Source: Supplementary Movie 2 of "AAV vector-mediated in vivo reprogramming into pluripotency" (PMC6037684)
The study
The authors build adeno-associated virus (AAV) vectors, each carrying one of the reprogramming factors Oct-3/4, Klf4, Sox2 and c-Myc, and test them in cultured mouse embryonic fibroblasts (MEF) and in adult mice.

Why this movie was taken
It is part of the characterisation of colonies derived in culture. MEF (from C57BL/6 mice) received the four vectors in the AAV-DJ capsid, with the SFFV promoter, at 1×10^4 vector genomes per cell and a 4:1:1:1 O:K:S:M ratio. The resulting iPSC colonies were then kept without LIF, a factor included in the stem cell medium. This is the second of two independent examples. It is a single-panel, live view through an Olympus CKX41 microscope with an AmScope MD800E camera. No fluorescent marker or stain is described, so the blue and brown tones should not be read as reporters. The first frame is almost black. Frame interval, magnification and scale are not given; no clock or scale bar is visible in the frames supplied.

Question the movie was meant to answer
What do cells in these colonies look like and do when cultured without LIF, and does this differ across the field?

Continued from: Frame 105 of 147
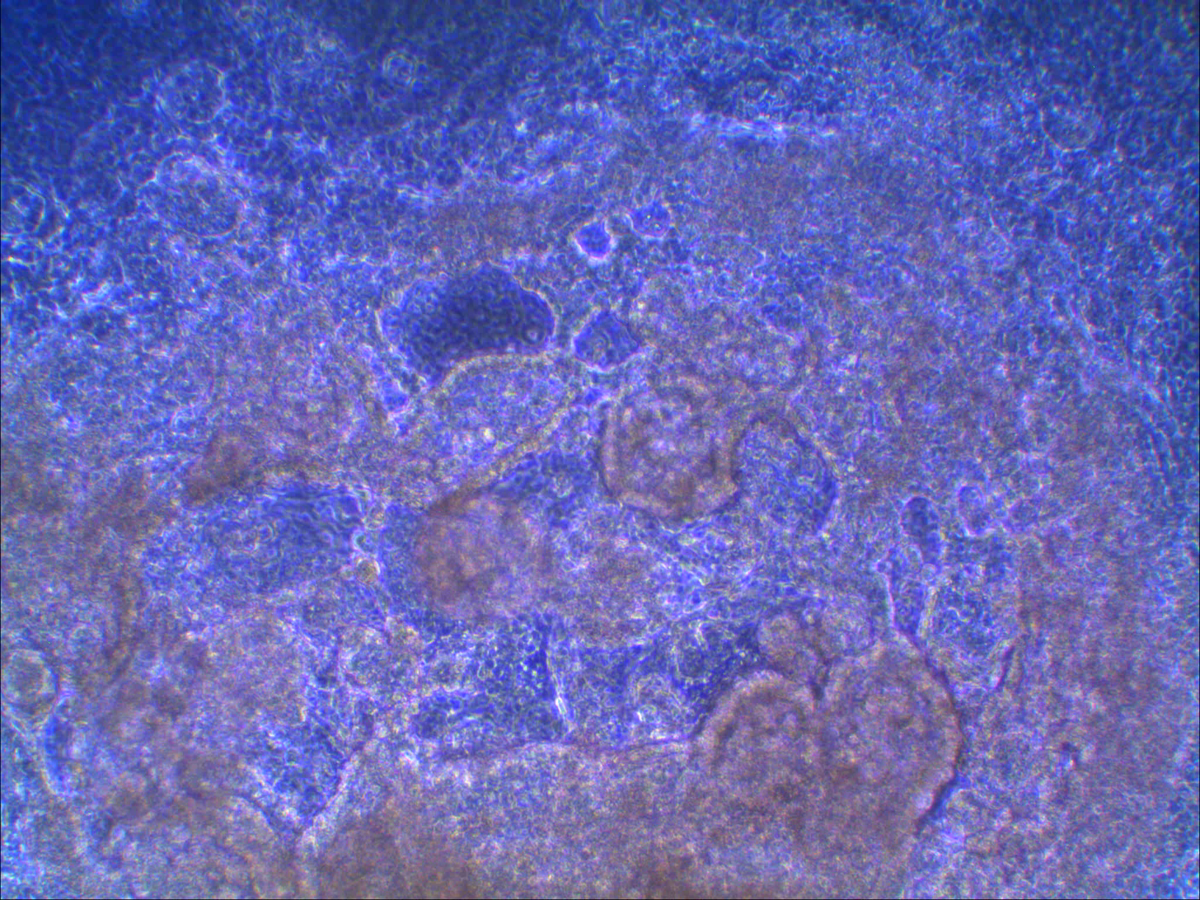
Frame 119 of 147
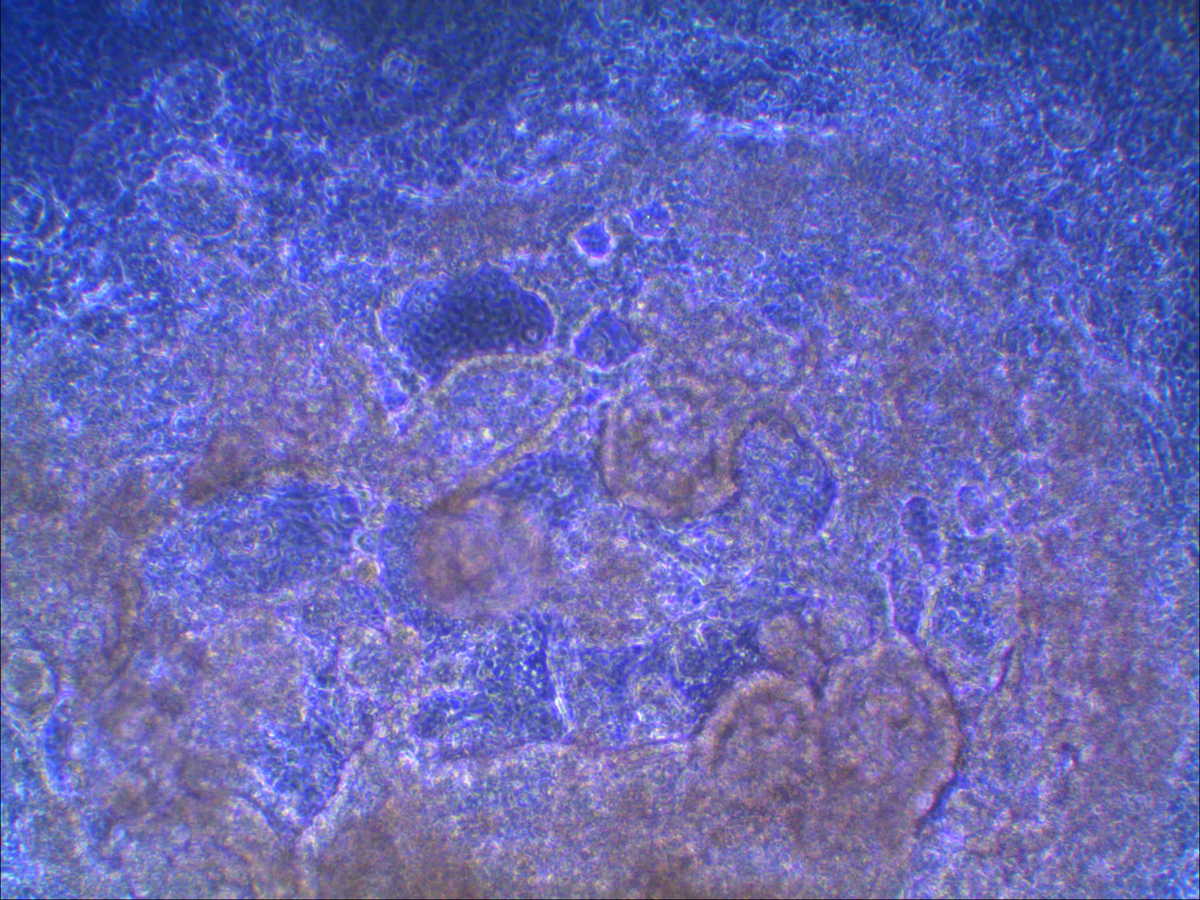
The compact mass contracts as a whole at frame 110, 13 frames after its last beat, and relaxes within two frames. Its core moves at about 111 and again in the current frame, so the core keeps its spacing of seven to eight frames while the whole mass fires more slowly. The smooth, streaky look at frame 119 belongs to this core movement and to the start of a wider pull.

The thin sheet contracts at frames 115 to 116, six frames after the mass, and the thick-rimmed nodule at 115, 11 frames after its last beat. The tissue beside the largest clear space beats at 110 and 117, and one paired lobe at 114. In the thick tissue away from the nodule, the farther patch beats at 108 and 117 and the nearer one at 113. Each focus returns with its own characteristic interval, which is best explained by separate pacemakers in cardiac-type cells. The floor of the clear space and the cells beside the bright strand stay passive.

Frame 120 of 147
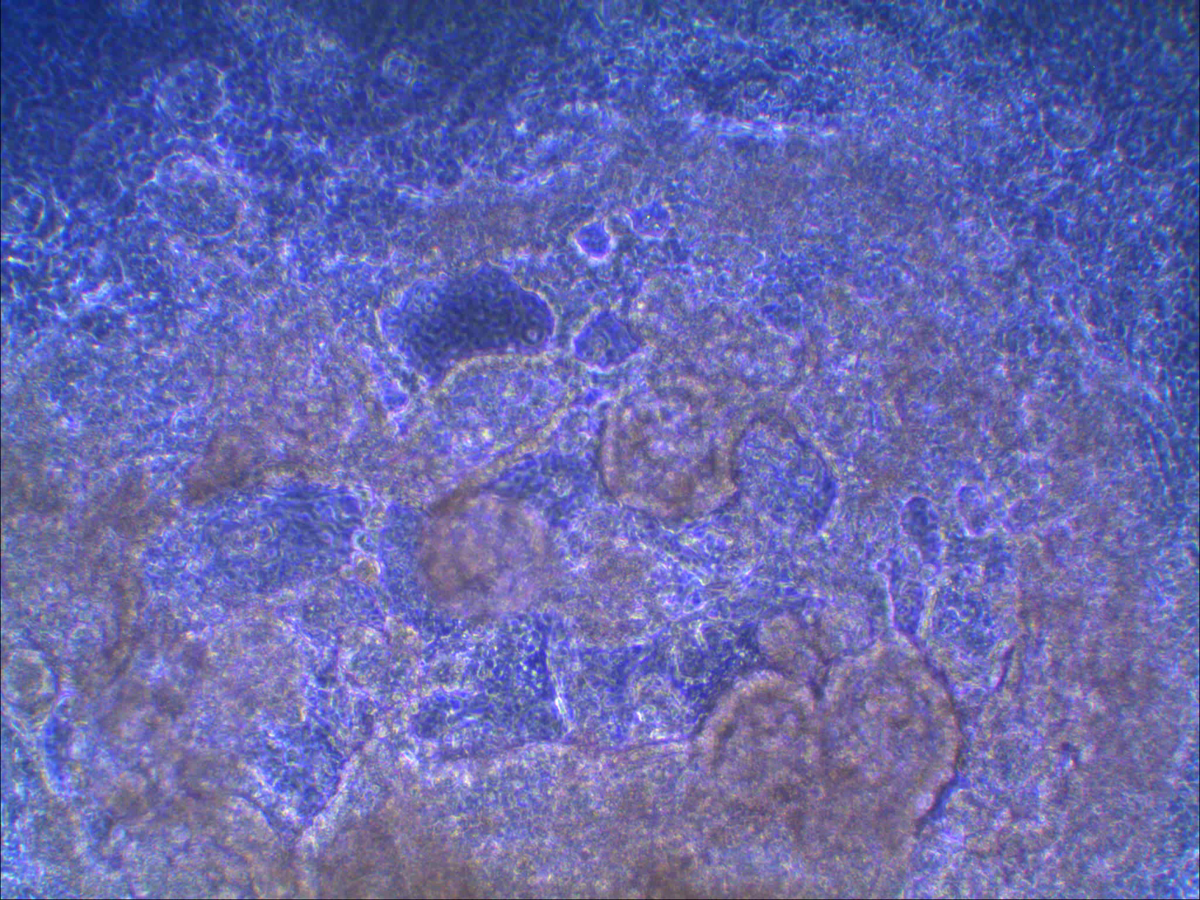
The whole compact mass now contracts, one frame after its core moved. Its cells sweep by about two percent of the mass's width toward the wall junction and the nodule-facing border, which turns round and crisp, while the core alone accounted for most of the movement at frame 119. This whole-mass beat comes ten frames after the last. The core may have triggered the larger group this time, but core movements usually pass without a whole-mass beat, so coincidence is as likely.

The wall end shifts slightly against the mass, so it takes part in or is pulled by the beat. The thin sheet, the nodule and the ring-bordered nodule farther out are at rest. The force stays close to the mass, as expected if the contracting cells are coupled to one another but poorly to their neighbours.

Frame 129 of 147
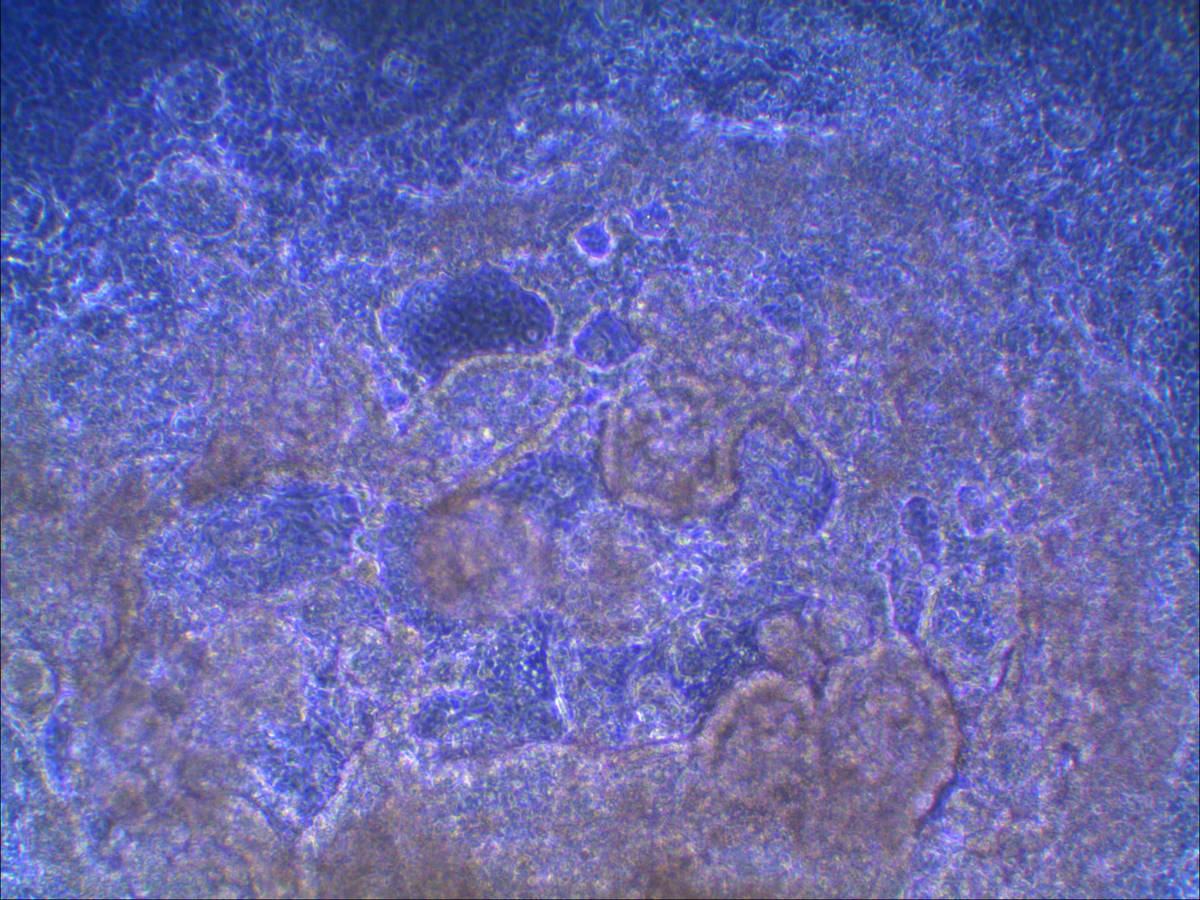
The compact mass releases its beat by about frame 121 or 122, and the thin sheet ends the interval in a strong contraction. The sheet starts to move at frame 128, and in the current frame its cells have converged, so a smooth, rounded patch replaces the open cell texture near the mass. The sheet follows the mass by nine frames this time, the longest delay so far. Any link between the two is therefore loose, or has failed and left the sheet to its own pacemaker.

The core of the mass moves at about frame 127, in its usual rhythm, with no whole-mass beat. The thick-rimmed nodule contracts at 126, again 11 frames after its last beat. The tissue beside the largest clear space, the nearer patch of thick tissue away from the nodule and one paired lobe all move near 123, and the farther patch at 127. With so many foci out of step, the field is seldom completely still, although the clear-space floor and the tissue far from these foci stay passive.

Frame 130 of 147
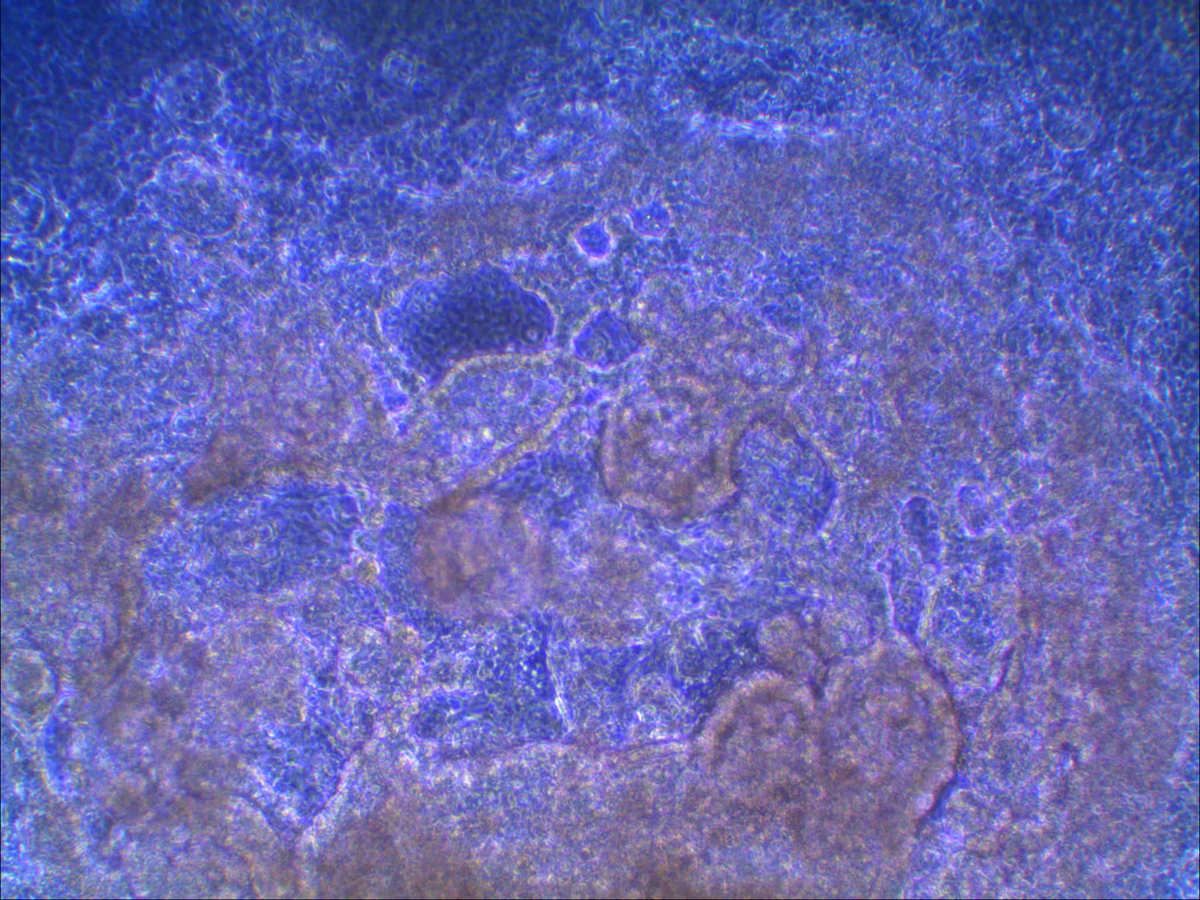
The thin sheet relaxes over this single step. Most of its displacement disappears, its cells spread back toward their resting places, and only about a third of the movement remains, seen as short streaks on the lobe side. Release this quick matches its earlier beats, and the sheet's own inward movement one frame before shows that it had shortened itself.

The tissue beside the largest clear space beats as the sheet lets go, about seven frames after its last movement, so it again behaves as a separate focus. The compact mass makes no whole-mass beat, and the thick-rimmed nodule and paired lobes are at rest. The mass border nearest the sheet looks firmer because the sheet's pull on it is ending.

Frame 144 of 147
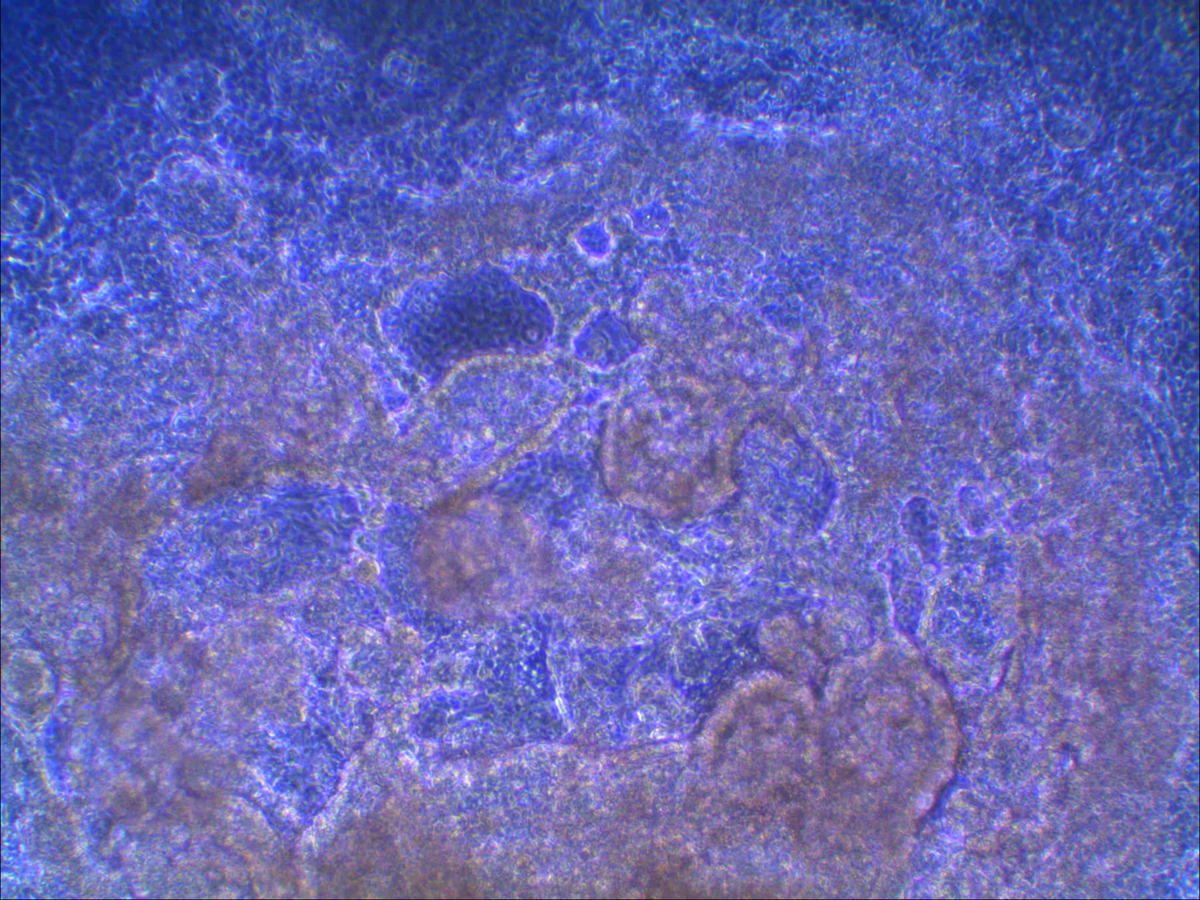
The compact mass contracts as a whole at frames 135 to 136, 16 frames after its last beat, and relaxes within two frames. Its core moves at about 134 and 142, continuing the faster rhythm of seven to eight frames. The thin sheet contracts at frames 141 to 142, six frames after the mass, with its cells again converging on the sheet's own centre. It is therefore contractile in its own right, although the mass may help to time it.

The nodule contracts at 137, 11 frames after its last beat, and the tissue beside the largest clear space at 136 and 142 to 143. One paired lobe moves at 132 and 141 to 142. The two patches of thick tissue away from the nodule beat together near 136, and the farther one is contracting again in the current frame, while the mass itself is at rest. Without LIF, this culture holds many small contractile foci, as patchy differentiation into cardiac-type tissue would produce, with non-beating cells between them.

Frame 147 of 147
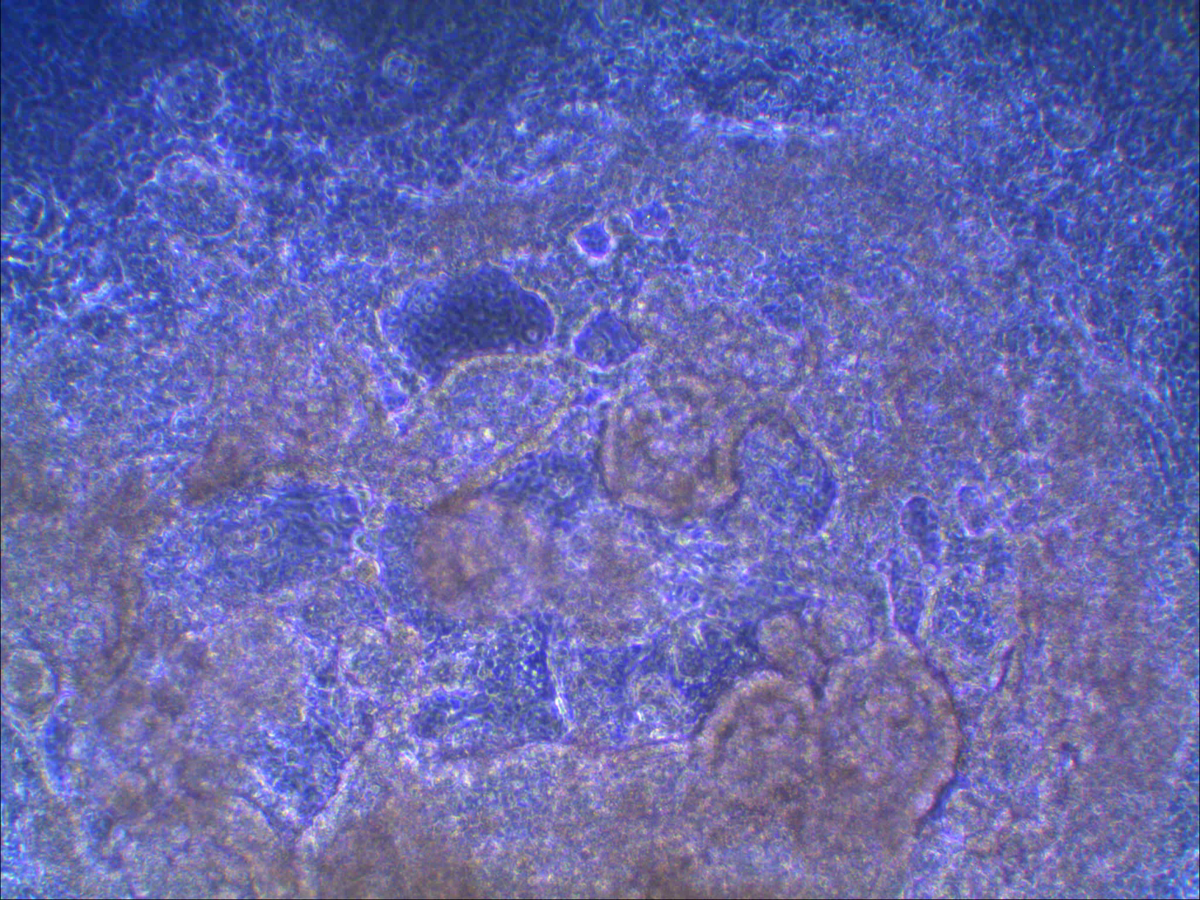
The thin sheet contracts in the last frame, so the movie ends with a beat in progress. Its cells converge and their outlines smear just below the nodule, after the sheet had been at rest at frames 145 to 146. This comes only five frames after its previous beat, whereas earlier gaps were 9 to 16 frames, and the compact mass has not beaten in between. An extra pacemaker firing within the sheet is the likeliest cause, which shows that the sheet does not need the mass to trigger it.

The compact mass and the thick-rimmed nodule rest. The nearer patch of thick tissue away from the nodule beats at 145 to 146. Without LIF, neighbouring regions differ in whether they beat and how fast. Repeated, self-generated shortening in several places fits spontaneous cardiac-type differentiation, but proof would need markers or calcium recordings, and beat rates per minute remain unknown without a frame interval.

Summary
Mouse fibroblasts reprogrammed with Oct-3/4, Klf4, Sox2 and c-Myc can renew as pluripotent cells while LIF acts through its receptor, gp130 and STAT3 [PMC3924847]. Without LIF, such cells generally differentiate, often into different fates side by side. Here the culture is a patchwork of lobes, rimmed nodules, band-like walls and thin sheets, and this architecture holds throughout. Within it, about eight groups of cells contract and relax again and again, each event lasting about three frames. The thin sheet between mass, nodule and lobes moves most and beats every 12 frames or so (for example 41, 75, 116, 129). The compact mass beats as a whole at 17, 26, 38, 49, 57, 69, 84, 97, 110, 120 and 136, while its core moves alone every seven to eight frames. The nodule keeps a steady 11-frame rhythm, the tissue beside the largest clear space about 6.4 frames, and one paired lobe a weak 9-frame rhythm. Two patches of thick tissue away from the nodule beat every 9 to 10 frames. Calcium-triggered shortening in self-paced cardiac-type cells is the likeliest cause.

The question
The movie answers most of it. Without LIF, these cells form varied tissue, and several parts of it beat spontaneously. Behaviour differs across the field in two ways: some regions beat and others, such as the clear-space floor and the outer field, do not, and the beating regions keep different rhythms. Frame 80 shows the nodule contracting while mass and sheet rest, frame 120 the mass, and frames 129 and 147 the sheet. In the paper's other example of the same treatment, by contrast, widely separated parts of one large sheet beat together, mostly every 9 to 12 frames. Cardiac identity is an inference, since no marker is shown. Beat rates per minute are unknown without a frame interval, and without a LIF-treated culture the movie cannot show that LIF withdrawal caused these fates.

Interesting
First, each whole-mass beat from frame 17 onward is followed by one beat of the thin sheet, but the delay grows from two or three frames to six to nine, and the sheet then fires early at 147. Their intervals also tend to lengthen and shorten together. A slow, failing connection could do this: fibroblasts between cardiomyocytes slow conduction and can let synchrony lapse [PMC3123623]. Two drifting pacemakers could look similar. My confidence in the order is high, in the coupling moderate. Voltage imaging across the border, and cutting it, would test the link.

Second, the core of the mass keeps its rhythm of 7.6 frames through the slower beats of the mass around it. Touching clusters of cardiomyocytes synchronise in other work [PMC8178324], so these two groups are probably poorly coupled. I am fairly sure of the two rhythms, less of the reason. Calcium imaging with connexin-43 and troponin T staining would help.

Third, a cobblestone-like cell sheet seems to floor the largest clear space and does not beat, close to tissue that beats fastest. It could be endoderm, and direct contact with endoderm-like cells promotes cardiac progenitors from mouse pluripotent cells [PMC3462754]. The pattern is moderately clear, but its identity is a guess. E-cadherin, Sox17 and Foxa2 staining would test it.

